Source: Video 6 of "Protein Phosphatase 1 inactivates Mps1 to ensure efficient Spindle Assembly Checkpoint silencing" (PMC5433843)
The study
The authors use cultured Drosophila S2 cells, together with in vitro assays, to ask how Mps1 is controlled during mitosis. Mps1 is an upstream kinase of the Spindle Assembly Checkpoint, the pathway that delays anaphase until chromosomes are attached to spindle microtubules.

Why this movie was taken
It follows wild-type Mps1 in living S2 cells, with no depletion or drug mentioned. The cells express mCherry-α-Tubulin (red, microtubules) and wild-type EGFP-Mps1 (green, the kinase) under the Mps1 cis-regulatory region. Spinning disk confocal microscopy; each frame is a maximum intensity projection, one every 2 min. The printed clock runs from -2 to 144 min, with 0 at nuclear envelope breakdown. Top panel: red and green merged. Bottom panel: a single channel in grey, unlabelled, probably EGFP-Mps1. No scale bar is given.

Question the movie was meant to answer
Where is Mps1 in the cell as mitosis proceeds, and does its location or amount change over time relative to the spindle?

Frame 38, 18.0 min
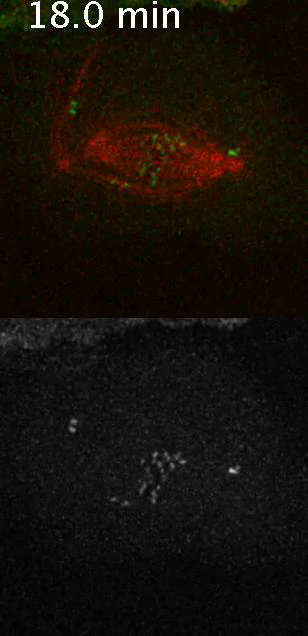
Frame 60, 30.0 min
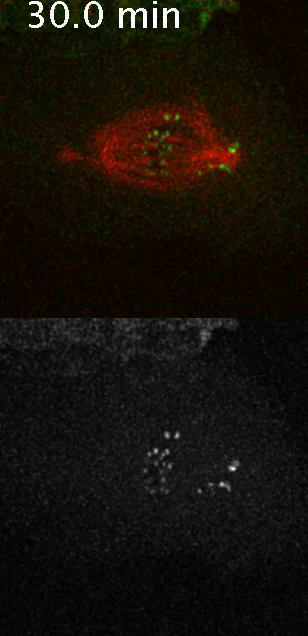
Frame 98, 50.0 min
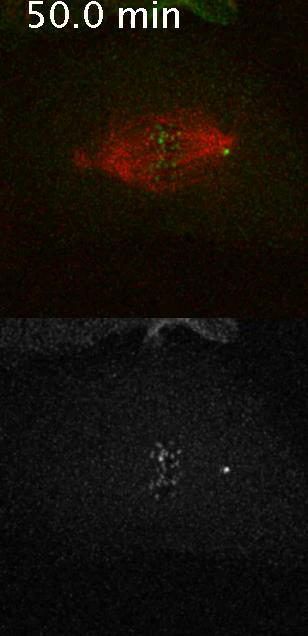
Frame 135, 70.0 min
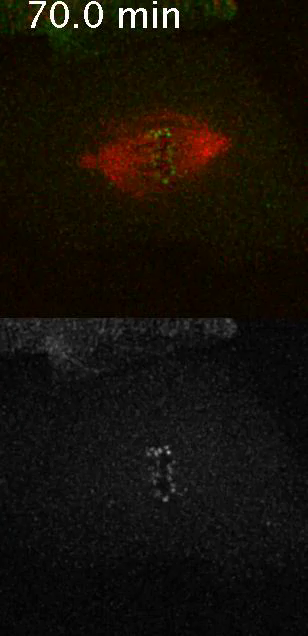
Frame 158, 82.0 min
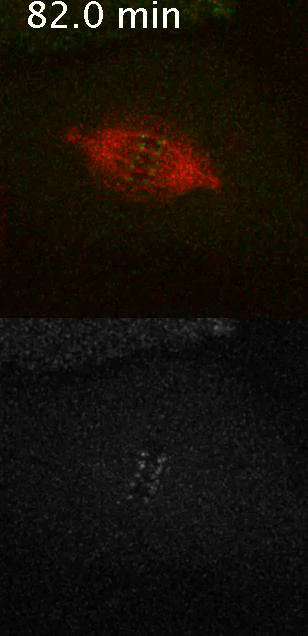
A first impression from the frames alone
Aligned kinetochores keep Mps1 while a chromosome is unaligned, then the whole plate loses it, as if plate loading were controlled cell-wide. Seen: kinetochores in the equatorial rows retain Mps1 from about 18 to 74 min while outliers persist. After the last outlier vanishes, plate signal falls at 76-82 min and again by 86 min. Purely local attachment-dependent removal would predict each kinetochore clearing on its own schedule after bi-orientation. Inference: an unattached kinetochore may sustain Mps1 elsewhere through a diffusible state, such as checkpoint-protected cyclin B-Cdk1 activity or restrained phosphatase, so plate loss would follow checkpoint weakening as well as attachment. Slow attachment maturation across the plate is the main alternative, and row spacing did increase slightly near the loss.

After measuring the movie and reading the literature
Plate loses Mps1 when last chromosome aligns
In one fly cell, chromosomes already lined up kept a checkpoint kinase for nearly an hour while another lagged and began losing it when that one joined, but a second normal cell with none lagging kept much of it for about half an hour, so a laggard is not needed to hold it there.

The decisive tests cannot be run on these movies: no straggler is removed, Cdk1 is not held active, and no cell carries both Cyclin B and Mps1 markers. The timing coupling is seen in one cell and in neither of the two other movies with a full plate.

Mps1 marks kinetochores that still need microtubules, so it should leave each one as it attaches. In this cell the equatorial kinetochores kept a stable amount for almost an hour while stragglers sat near the poles. Plate signal was flat from 16 to 74 min (-0.12% per min), and a plateau-then-decay fit breaks at 74 min, with 95% of resampled fits between 68 and 80. The last straggler is seen at 74 min and gone at 76. Cytoplasmic signal is constant, which rules out bleaching. Some measurements blur the break: peak brightness fits a smooth curve slightly better, the straggler was out of sight at 70 and 72 without a plate fall, one upper pair kept Mps1 to about 100 min, and the paper's own average is already lower at 74 than at 60.

At the break the two kinetochore rows also move apart, from 15.1 to 18.8 px, and the spindle turns. Last alignment, stretch and presumed checkpoint release are therefore confounded.

Video 7, also wild type, loosens the link. The paper marks metaphase at 21 min and I see no straggler afterwards, yet plate signal is 91 at 42 min and 107 at 49 against 109 at 21, and is lost between 56 and 84, before anaphase near 105. In Video 8, with Mps1 that binds PP1 poorly, the plate stays bright about 40 min after its straggler joins. A straggler was thus not required, although a plate that still signals could sustain a cell-wide state. Video 9, lacking BubR1, fades early on a disorganised spindle, which fits a state effect, but it carries mutant Mps1 and attachment was not measured.

The paper plots this cell with metaphase near 76 min and says a residual pool persists until anaphase onset. It links Cyclin B loss to PP1, but for Mps1 activity, and notes evidence that silencing occurs while CDK1 is high. Human work shows CDK1-Cyclin B permits Mps1 loading at unattached kinetochores. What remains new is the separate plate time course in one cell.

Joint local maturation and progress toward anaphase is most likely. Ablating the last straggler in cells with Cyclin B and Mps1 labelled would test it.

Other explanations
Percentages overlap, since 1 and 2 can both hold.
1. Cell-wide checkpoint or Cyclin B-Cdk1 state sustained by the straggler (first reader), about 20% as main cause. For: near-synchronous drop at last alignment in 1 cell; Cyclin B falls fast once all chromosomes biorient (Figure 6H; in Video 14 the cell signal is 55 at 28 min, 47 at 34, 27 at 40); in BubR1-depleted Video 9 Mps1 fades 107 to 42 between 4 and 20 min on a disorganised spindle. Against: coupling repeats in 0 of 2 movies; Video 7 holds signal to 49 min with no straggler and Video 8 about 40 min after its straggler joins, unless the plate itself keeps signalling; the paper notes silencing occurs with high CDK1. Video 9 carries mutant Mps1 and attachment was not measured.
2. Purely local maturation (attachment, tension), about 25% as sole cause. For: spacing step at 76, uneven loss with one upper pair last, brighter unaligned kinetochores. Against: no stepwise fall of the plate during 58 min; r=0.21 before the break. Individual pair ages could not be tracked.
3. Rotation or focus changing both spacing and intensity, about 10% for the early 76-82 fall. The axis turns at 76, but loss goes on to near zero and projections limit focus effects.
4. Bleaching: rejected, cytoplasm flat.

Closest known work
Nearest: PMC5433843 (source, opened): same cell plotted, same residual plate pool, proposes Cyclin B-CDK1-PP1 control of Mps1 activity. Left as new: only the separate plate time course and its break near last alignment, in 1 cell.
PMC6446832 (opened at passages): human CDK1-CCNB1 phosphorylates MPS1 S281 to allow kinetochore localisation; PP2A-B55 reverses it below a Cyclin B threshold. Same: a cell-wide state gates Mps1 loading. Differs: human cells and unattached kinetochores; plates in the nocodazole live assay were chosen with no MPS1 puncta.
PMC3969274 (opened at passages): the checkpoint depends on Cdk1 in mouse oocytes and embryos; Mps1 activation named only as a possible mechanism.
PMC6446853 (abstract only): CDK1-CCNB1 and MPS1 both leave kinetochores upon attachment; supports local loss.
Five searches gave no paper testing whether a straggler sustains Mps1 on aligned kinetochores.

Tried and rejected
Bleaching or gain change (cytoplasm flat). Repeated frames as false persistence (collapsed). Straight decline throughout (worse fit for both measures); a smooth curve is not rejected for peak brightness. Frame-to-frame control by stretch before 74 min (r=0.21). Spindle length change as cause of wider rows: 151 px at 74, 153-163 at 76-84, not decisive. Row spacing after 84 min discarded because the two-row fit fails on dim rows. Spacing in Videos 7 and 8 is coarse. Per-kinetochore age could not be measured at 2 min sampling in projections.

